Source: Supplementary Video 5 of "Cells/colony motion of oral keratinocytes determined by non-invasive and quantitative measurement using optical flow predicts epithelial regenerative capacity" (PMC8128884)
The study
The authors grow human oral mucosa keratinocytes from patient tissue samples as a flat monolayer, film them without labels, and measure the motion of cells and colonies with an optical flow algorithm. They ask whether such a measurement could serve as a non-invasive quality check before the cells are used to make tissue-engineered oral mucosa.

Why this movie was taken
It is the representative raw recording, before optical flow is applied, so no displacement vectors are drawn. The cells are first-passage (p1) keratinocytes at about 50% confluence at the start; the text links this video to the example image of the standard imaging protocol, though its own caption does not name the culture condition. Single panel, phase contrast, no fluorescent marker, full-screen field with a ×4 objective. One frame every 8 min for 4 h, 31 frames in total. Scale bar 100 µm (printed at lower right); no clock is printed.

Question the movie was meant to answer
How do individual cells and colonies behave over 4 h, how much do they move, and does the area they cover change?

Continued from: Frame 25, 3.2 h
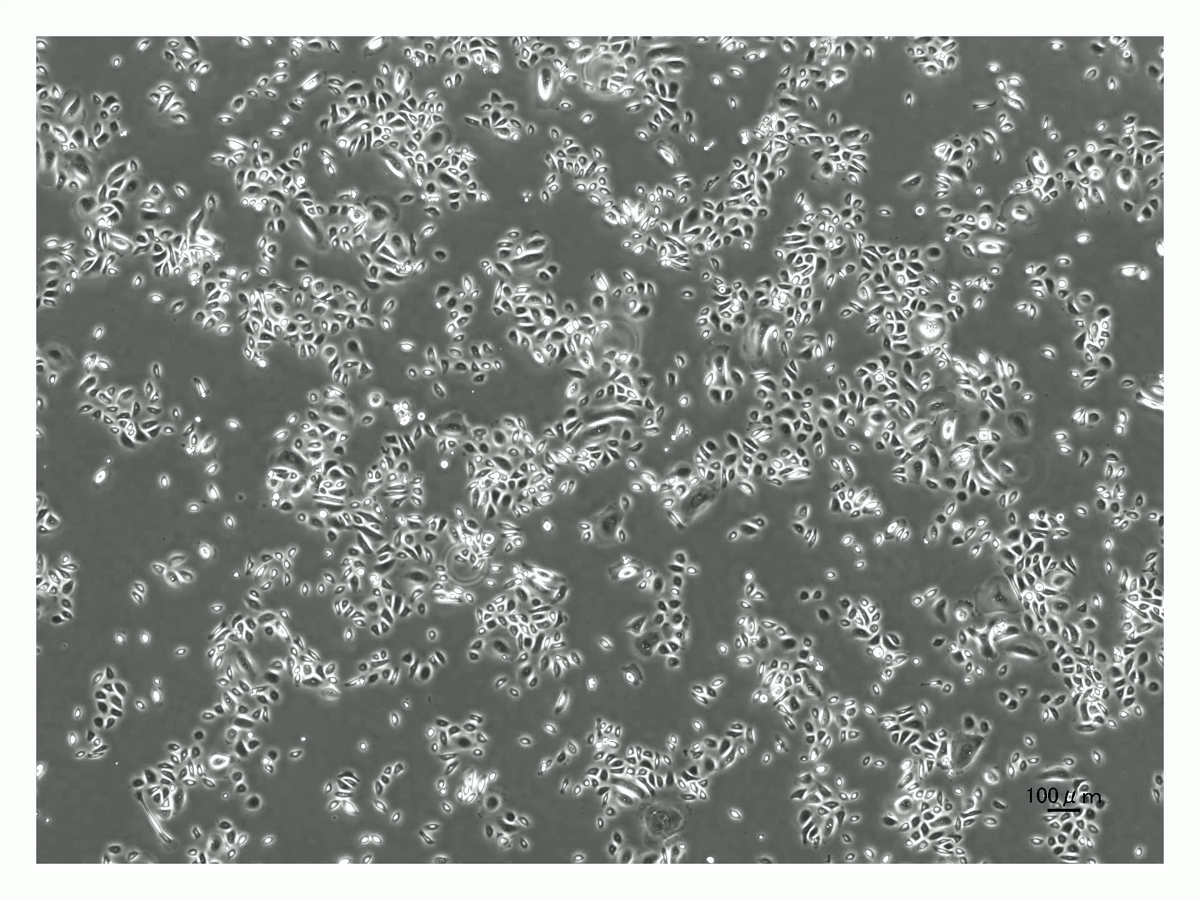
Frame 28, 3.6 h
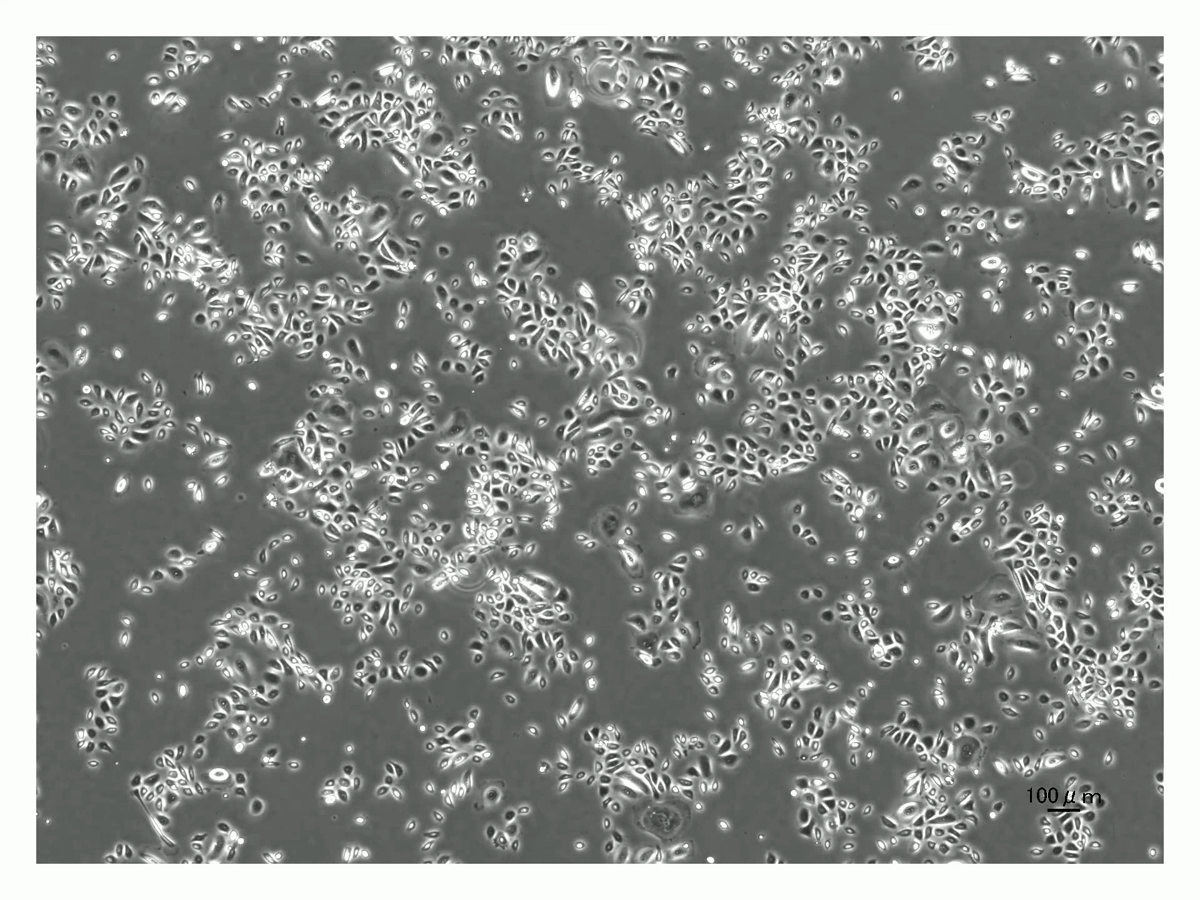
The small keratinocytes are still making and breaking contacts within minutes, so new links seldom become lasting colony structure. The string I saw reaching the upper-centre cluster separates from it by 3.3 h, and the cluster then loosens into the colony on its right. Meanwhile, a scattered row above the central colony gathers into a compact group, and other small cells trail from the foot of that colony toward the one below. In the gap between the left and central colonies, the second rounded cell also cleaves by 3.3 h. The bright clump gives way to spindle-shaped cells, most likely daughters re-spreading after mitosis; one bright cell among them stays nearly still and may be dead or loosely attached.

The large cells mostly relax. The elongated granular cell below the right-hand colony shortens and loses its bright rim by 3.5 h, probably re-spreading as tension falls. A plump cell approaches the solitary flat cell beside it and stretches out against it, probably by forming adhesions. By contrast, the large cell at the foot of the central colony stays round. Gaps open as others close, so overall coverage shows no clear change.

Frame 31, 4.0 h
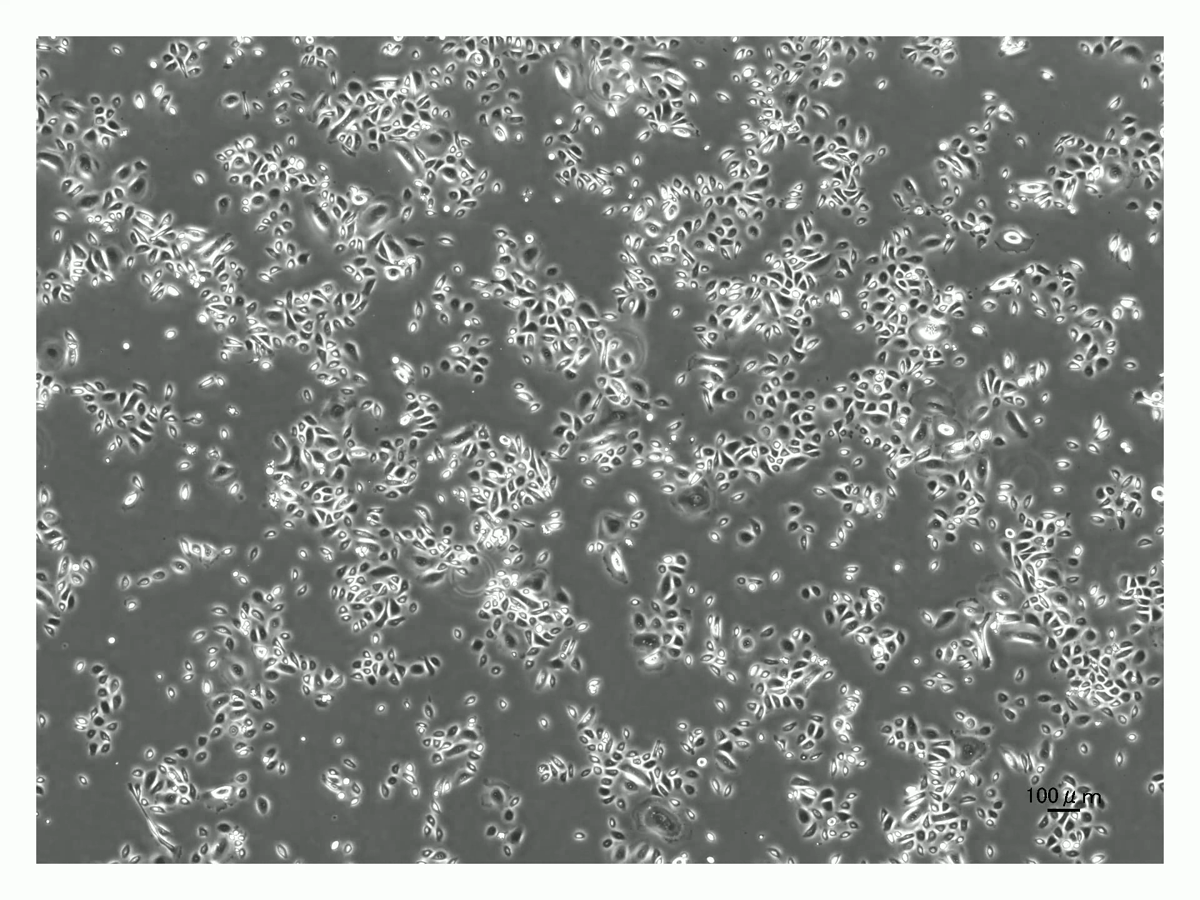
The small keratinocytes end the film as they began, crawling, mixing and reconnecting without taking over the open surface. A single-file chain below the right-hand colony shortens and disperses, most of it by 3.7 h, with some cells apparently gathering at the colony edge.

The large cells go on changing tension individually. Near the right side, a flat granular cell's body thickens and brightens while a thin, ragged skirt stays spread around it, so contraction is probably central while peripheral adhesions hold. A plump cell just below it elongates and reaches a neighbouring group, with small fragments behind it, possibly retraction fibres. The large granular cell at the foot of the central colony, round for about an hour, becomes lobed at 4.0 h. This fits the start of cytokinesis, and if so a large cell here is not terminally differentiated; the film ends too soon to exclude blebbing.

Over 4 h, motion is strong but mostly rearrangement. At least 40 small cells visibly divide, yet the area occupied by cells and their halos rises only from about 50% to 53% of the field, and brighter halos may account for part of that.

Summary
Small, basal-like oral keratinocytes behave here as a loosely connected, crawling and dividing population. Solitary cells move about 95 µm/h and crowded ones roughly a third as fast, throughout the film. Neighbours share direction only over about 60 µm, and the agreement is nearly gone by 100 µm, so cells rearrange instead of advancing as a sheet. Contacts are partly temporary: at the upper centre, a cluster formed by 0.3 h loses and gains members, keeps a core around a larger cell, travels about 200 µm with it by 2.4 h and merges with its neighbour by 3.6 h. Larger granular cells alternate between spread and contracted, refractile shapes. Some, like the one near the scale bar, stay in place; others travel, such as one that crawled about 70 µm in half an hour to the foot of the central colony. At least 40 cells round up, cleave in two and re-spread, while at least one rounded cell appears to die.

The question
Largely answered for this field. Individual cells move a cell length or more within 0.5 h, and colonies fray, merge and split. By 4 h about a third of the initially empty surface has been occupied and over a quarter of the initially covered surface vacated, so losses nearly balance gains. The area of cells plus halos rises only from about 50% to 53%, mostly after the first hour; halos brighten over the same time, so true spreading may be smaller. Division probably contributes, as may cells entering the field. Speeds come from short steps and isolated cells; long tracks in crowds remain unreliable at 8 min intervals. The film alone cannot show whether motility predicts quality, but in related oral keratinocyte cultures, adding EGF raised motility and shortened doubling time (PMC10392064).

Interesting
First, colonies keep roughly their territory although members mix: smoothed over about 80 µm, the pattern of coverage at 4 h still closely resembles the start. Weak adhesion may hold cells together, since low calcium (0.06 mM) is used in related cultures (PMC10392064), or deposited laminin-332 may retain them. Persistence is well supported, the cause speculative. Raising calcium, blocking E-cadherin, or staining laminin at colony sites and in gaps would help.

Second, large granular cells contract and re-spread within tens of minutes. Actomyosin tension is plausible, but pulling by neighbours is not excluded. One such cell rounded for about an hour and became lobed at 4.0 h, which raises doubt that all are terminally differentiated. Longer filming followed by involucrin staining would test identity. Blebbistatin would test the contractions; in epidermal keratinocyte colonies it did not stop collective motion (PMC6904747), so shape cycling and crawling could be separable.

Third, rounded bright cells are a mixed class: most of those followed to an outcome divide, a few stay motionless or fragment. Since mitotic cells barely move while round, a speed measure could dip where division is frequent; live DNA labelling would separate the fates.

Fourth, ringed discs drift roughly 350 µm in a shared direction while fixed cells and specks stay put, so they are objects outside the cell plane. Optical flow could count them as cell motion; refocusing through z or filming a cell-free dish would check this.

